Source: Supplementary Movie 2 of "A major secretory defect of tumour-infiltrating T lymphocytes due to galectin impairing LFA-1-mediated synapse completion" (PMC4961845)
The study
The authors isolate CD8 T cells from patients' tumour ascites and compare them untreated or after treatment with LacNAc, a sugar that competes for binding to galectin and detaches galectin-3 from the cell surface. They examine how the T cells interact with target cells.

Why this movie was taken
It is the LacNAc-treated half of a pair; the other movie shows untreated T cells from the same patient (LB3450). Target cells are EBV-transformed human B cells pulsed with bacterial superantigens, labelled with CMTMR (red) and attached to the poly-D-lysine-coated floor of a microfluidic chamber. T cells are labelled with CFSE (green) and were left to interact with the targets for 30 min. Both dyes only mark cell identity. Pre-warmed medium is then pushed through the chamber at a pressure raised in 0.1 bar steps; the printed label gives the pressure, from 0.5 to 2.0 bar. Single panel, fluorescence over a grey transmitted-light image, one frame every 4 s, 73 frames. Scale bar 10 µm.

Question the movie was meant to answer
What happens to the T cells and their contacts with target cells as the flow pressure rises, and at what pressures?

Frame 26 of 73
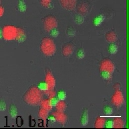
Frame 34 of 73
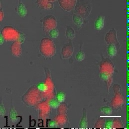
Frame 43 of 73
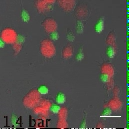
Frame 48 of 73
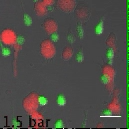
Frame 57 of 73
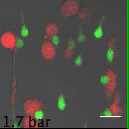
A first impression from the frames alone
An oblique T-cell strand points back to where its lost target had been. Seen: this T cell leans toward its former target just after losing it, then draws out a strand whose upstream end lies near the last T cell-B cell contact site. The strand runs roughly 20 degrees off the flow, whereas most other strands run nearly parallel to it. It persists to 2.0 bar. Inference: the strand may be anchored to B-cell membrane or adhesion material left on the floor, so part of the synapse may have outlived the target. The obliqueness also suggests a second anchor under the T-cell body, because a single free tether should align with flow. The alternative is a patch of the T cell's own original floor footprint, which lies close by.

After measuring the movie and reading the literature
Slanted T-cell strand, probably an ordinary floor tether
After a B cell was knocked away, a T cell in flowing medium stayed moored by a slanted strand, but the strand starts within the T cell's own original resting place and T cells standing clear of any B cell draw out strands too, so it is probably an ordinary tether to the floor.

What the strand is fixed to cannot be tested in this movie, because no membrane or adhesion label was used, and there are no flow tracers to test why it slants. This report concerns one T cell.

The strand itself is real. After the touching B cell disappears at frame 26, the T cell tilts up and to the right, creeps downstream and draws out a strand visible in fluorescence and transmitted light until 2.0 bar. It lies 19-21° off the flow axis, the most slanted of nine strands with usable fits; the other eight lie between -14° and +11°.

It does not point to the last contact. In frame 25 another B cell arrives and the target swings to the downstream side. The strand's foot is 2.6-3.4 µm from that contact. It is 0.6-1.3 µm from the earlier contact, but also 0.9-1.7 µm from the T cell's own starting centre and inside its early outline in 10 of 10 frames.

The paper's 0 bar panel helps to choose. A T cell at this position is already seated, with a gap to the nearest B cell; they touch in the 0.5 bar panel and were not scored as a conjugate. Strands also form without a B cell: 4 of 11 examined belong to T cells at least 2.4 µm from B-cell signal early on. No B-cell dye is detected at the foot, although a visible red strand is; bare membrane would escape this test.

Some measurements do not help this reading. Only 5 of 9 untruncated feet lie in the T cell's own early outline, and only 1 of the 4 B-cell-free ones does, possibly because faint strands were not traced to their ends. One untreated T cell that was a marked conjugate at 0 bar later shows a strand tilted 11° toward where its B cell had been, though another conjugate's strand roots on the far side.

I infer, at about 75%, a tether from the T cell's own floor attachment, which the paper measures for single T cells. The slant may come from a second attachment under the body or from oblique flow; a neighbour creeps 13° left.

Tethers back to a cell's initial position are known in trypanosomes, and upstream-anchored tethers in neutrophils. What remains new is one more cell type, n = 1.

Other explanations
1) Anchor on B-cell membrane or adhesion material (about 12%). For: foot 0.6-1.3 µm from the frames 1-24 contact; frame 26 leans that way; a second lost-target strand tilts toward its old target. Against: no dye at the foot (blind to bare membrane); the T cell seems to have been seated before contact; the foot is not at the frame-25 contact; another conjugate's strand roots on the far side from its B cell.

2) Tilt mainly from oblique local flow (about 20%; compatible with any anchor). For: a neighbour at (111,45) creeps 13° left, this body 12° over the movie. Against: the strand near x=80 is within 3° of vertical and creep directions are mixed. Needs tracers; could not be run.

3) Second attachment beneath the body keeping the tilt (about 55% as a contributor; compatible with any anchor). For: constant 18-21° chord with slow creep. Not seen directly.

4) Imaging artefact (under 5%). Against: seen in green and transmitted light over many frames. The frame-26 ghost may be one.

5) Unstained cell or fragment holding the foot (under 5%). Only a small widening is visible there in frames 68-73.

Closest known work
PMC10032539 (opened in passages), nearest: Trypanosoma epimastigotes dragged by flow stay joined to their initial position by membrane nanotubules with an anchoring pad; multiple tethering occurs. Same: flow-drawn tether back to the cell's own start. Different: organism.

PMC4928115 (opened in passages): rolling neutrophils trail load-bearing tethers 2-30 µm long from upstream anchor points. Different: neutrophils on P-selectin; its 22° is tilt from the floor, not in-plane.

PMC8230032 (opened in passages): review of neutrophil tether mechanics, including multiple tethers and breakage at the anchor.

PMC4961845 (source, opened): same cells; single TILs hold to the slide; strands not discussed in the passages read.

PMC2065899, PMC8231098 (search only; not opened): membrane transfer at synapses.

Left as new: only that a human tumour-infiltrating T cell shows such a tether, tilted about 20° in plane, n = 1.

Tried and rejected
- An earlier claim that the untreated T cell at (17,83) is a B-cell-free control was wrong: Fig. 4a marks it as a conjugate at 0 bar. Withdrawn.
- The earlier foot-coverage counts in a check rested on hand-placed feet; replaced by traced feet, which gave a weaker result, 5 of 9.
- o_108 and o_95 feet unusable: the trace ran to the box edge or into a neighbour.
- Focal fits for frames 59-63 and 69-73 had too few rows.
- Neighbour creep as a flow proxy: mixed directions, inconclusive.
- Frame-26 ghost as a remnant: gone in one frame, not used.
- Duplicate frames: none.

